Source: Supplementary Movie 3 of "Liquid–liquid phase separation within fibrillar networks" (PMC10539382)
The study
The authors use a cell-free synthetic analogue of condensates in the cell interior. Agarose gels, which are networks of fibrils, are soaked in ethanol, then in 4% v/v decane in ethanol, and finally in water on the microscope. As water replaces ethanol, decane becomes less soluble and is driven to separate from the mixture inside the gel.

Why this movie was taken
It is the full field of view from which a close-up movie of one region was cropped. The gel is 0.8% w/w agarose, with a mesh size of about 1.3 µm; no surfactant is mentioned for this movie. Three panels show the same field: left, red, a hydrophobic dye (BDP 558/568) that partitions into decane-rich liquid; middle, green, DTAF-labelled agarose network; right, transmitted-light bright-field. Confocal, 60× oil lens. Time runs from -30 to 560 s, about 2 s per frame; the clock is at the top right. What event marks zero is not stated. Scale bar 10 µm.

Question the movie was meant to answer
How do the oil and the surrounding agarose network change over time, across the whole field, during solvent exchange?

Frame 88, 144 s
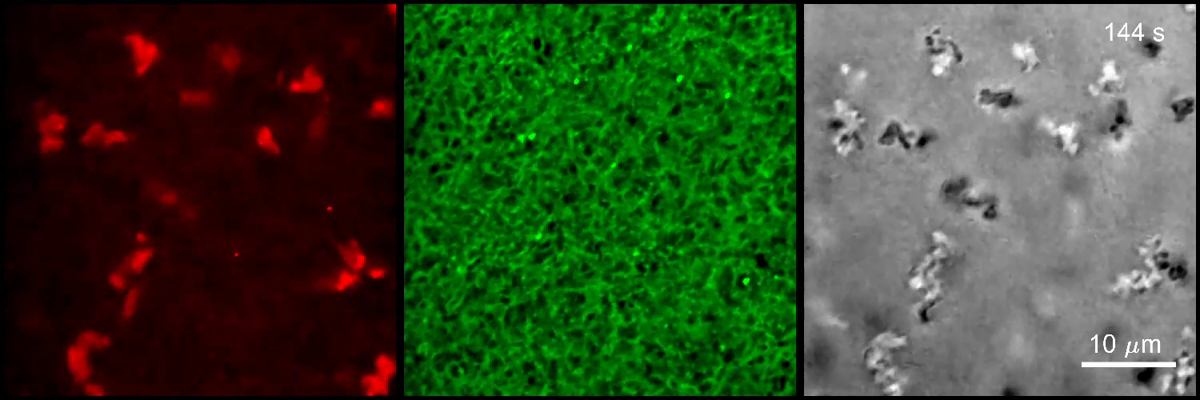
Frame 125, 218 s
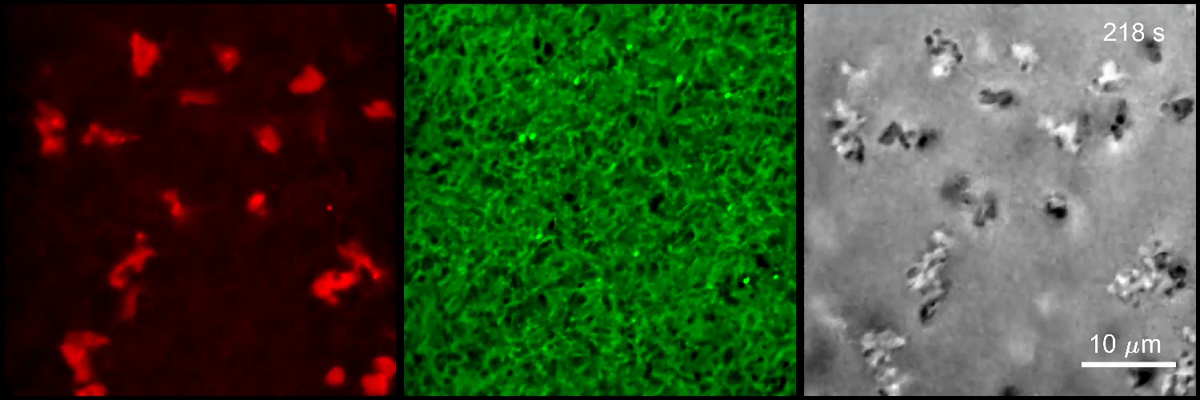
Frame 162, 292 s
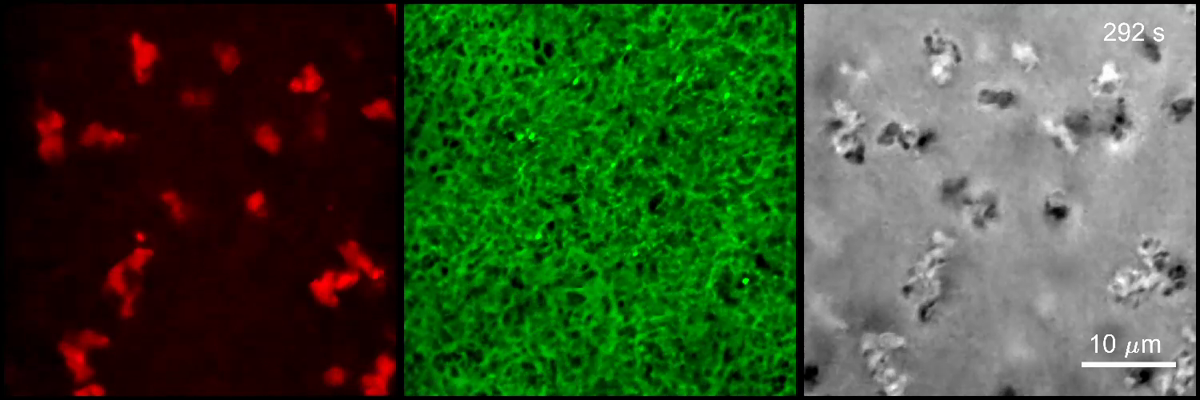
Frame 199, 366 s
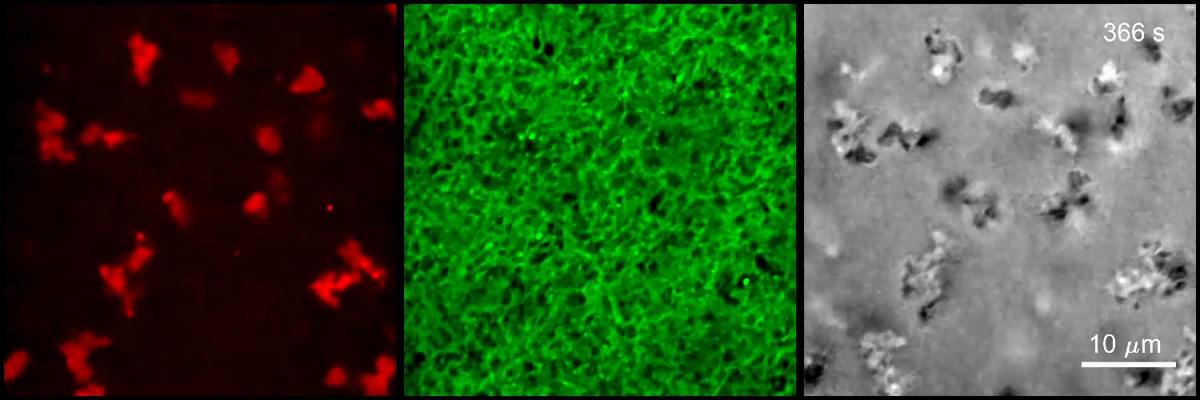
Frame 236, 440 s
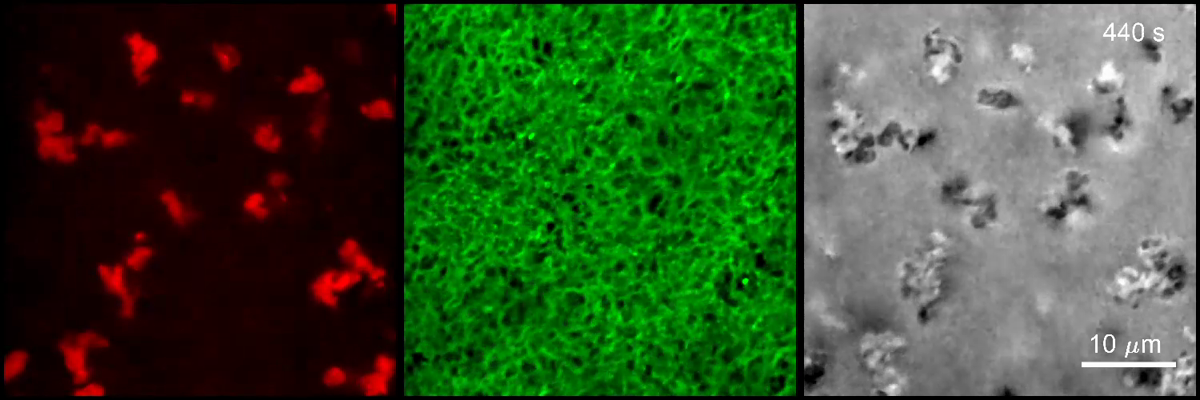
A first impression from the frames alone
Oil invades by pauses of minutes and jumps of seconds, with one droplet waiting about 140 s before branching. The compact droplet appears near 154 s, is nearly static from about 170 s, then sends out an arm at 310-312 s and another by 330 s. Other bodies jump at 186-200, 248, 350 and 386 s. The background describes how oil and network change but not this timing. Menisci held at pore throats (Haines jumps) are known in rigid porous media. In an elastic fibrillar gel a throat may instead open by fibril slip or fracture, so the waiting-time and jump-size statistics could tell capillary from network-limited failure.

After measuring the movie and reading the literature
Oil spreads through gel in sudden jumps
Oil separating inside an agarose gel sits still and then enters neighbouring pores within seconds; this is real, and it is the main result the source paper already reports, with jump sizes and jump counts over time.

The events the first reader listed are real. In a 0.8% agarose gel, one compact oil droplet appears at 152-154 s, fills its cavity in stages by about 174-178 s, and then hardly changes for about 134 s. One arm appears mainly between 306 and 314 s; a second starts abruptly at 324-326 s and fills more slowly. Drift is small and no frames repeat. The three comparison bodies jump at the times given, within seconds.

The general wording needs narrowing. Of 15 usable bodies, all have at least one abrupt step, but the median gap between steps is 30 s and only 4 of 57 gaps reach 134 s. Minute-long waits are a minority, and they belong to the late period: 9 of 15 bodies had no detected step from 176 to 304 s (8-10 at other thresholds), as jumps became rare across the field. The droplet was not unusual for its time.

The likely cause is ordinary. Oil does not wet agarose, so it is held at narrow openings until continued condensation pushes it through and it quickly fills the next pore. The authors say this, call it analogous to Haines jumps, show lobes narrowing as others fill, and plot stepped growth, jump sizes and jump counts in four gel concentrations. Abrupt lobes also appear in 3 of 3 independent growth movies opened. The background given to the reader left this out.

Did fibrils break? At the one jump examined, the pore pattern is nearly unchanged (correlation 0.95 against 0.98 without a jump), so gross fracture is not supported. Against a purely rigid picture, agarose signal at the arm fell about 7% in step with the jumps, more than at any of 2,000 random placements. Fibrils pushed aside, slipping, or dimmed by overlying oil would all look the same. The paper shows clear fracture as a separate process after phase separation.

Unsettled: one optical section cannot show where the oil came from. Red in the droplet dipped slightly, then rose, so drainage from the droplet is not demonstrated here. A blurred patch at the arm site beforehand leaves room for oil joining from out of plane.

What remains unpublished, as far as I found, is the waiting time per body. That is a modest extension, not a new phenomenon.

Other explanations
(1) Fibril slip or fracture opens the throat (about 10%). For: normalised green at the arm drops in step with the jumps, 0.981 at 300-320 s to 0.914 at 320-340 s; change across the jumps -0.070 versus -0.0001+-0.019 at 2,000 random oil-free placements, none lower; no unusual change before or after. So the gel there changes at the jump. Displacement by oil, slip, or an optical effect of overlying oil would each do this, and order cannot be resolved. Against: the pore pattern persists, and Fig. 3 shows fracture after phase separation is complete, as a different event. One jump tested, so no statement about others.
(2) Lobes crossing the focal plane smoothly (about 5%). For: arms are faint in red, hence partly out of plane, and a blurred dark patch lay at the arm-1 site beforehand. Against: no drift, and a steep rise in bright-field, which also sees out-of-plane material. Joining of out-of-plane oil is not excluded.
(3) Refocus, splice or compression artefact (under 2%): no repeats, no simultaneous change in control gel.

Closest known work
PMC10539382 (source, opened): same data, observation and mechanism; jump sizes and counts plotted. Left over: per-body waiting times only. PMC10769832 (opened): Haines jumps in sintered glass, 10-20 ms long with mean waits of 0.5 s and retracting menisci elsewhere; same irregular pause-and-jump pattern, but rigid medium and imposed drainage. PMC12776658 (passages searched): theory of phase separation in elastic networks citing the source; no match for jump, burst or abrupt. PMC7776970 (abstract only): Haines jumps with retraction in a hydrophobic porous medium.

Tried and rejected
Drift or repeated frames as cause. Gross fracture at the jump. Arms preferring an existing wide pore: green before the jumps was not unusual (16-23% of random placements lower). The droplet as an exceptional waiter for its time. Clear donor drainage in this movie. Pauses of minutes as the general rule: median gap is 30 s. My first green-loss test used a late window; repeated with adjacent windows in a check.

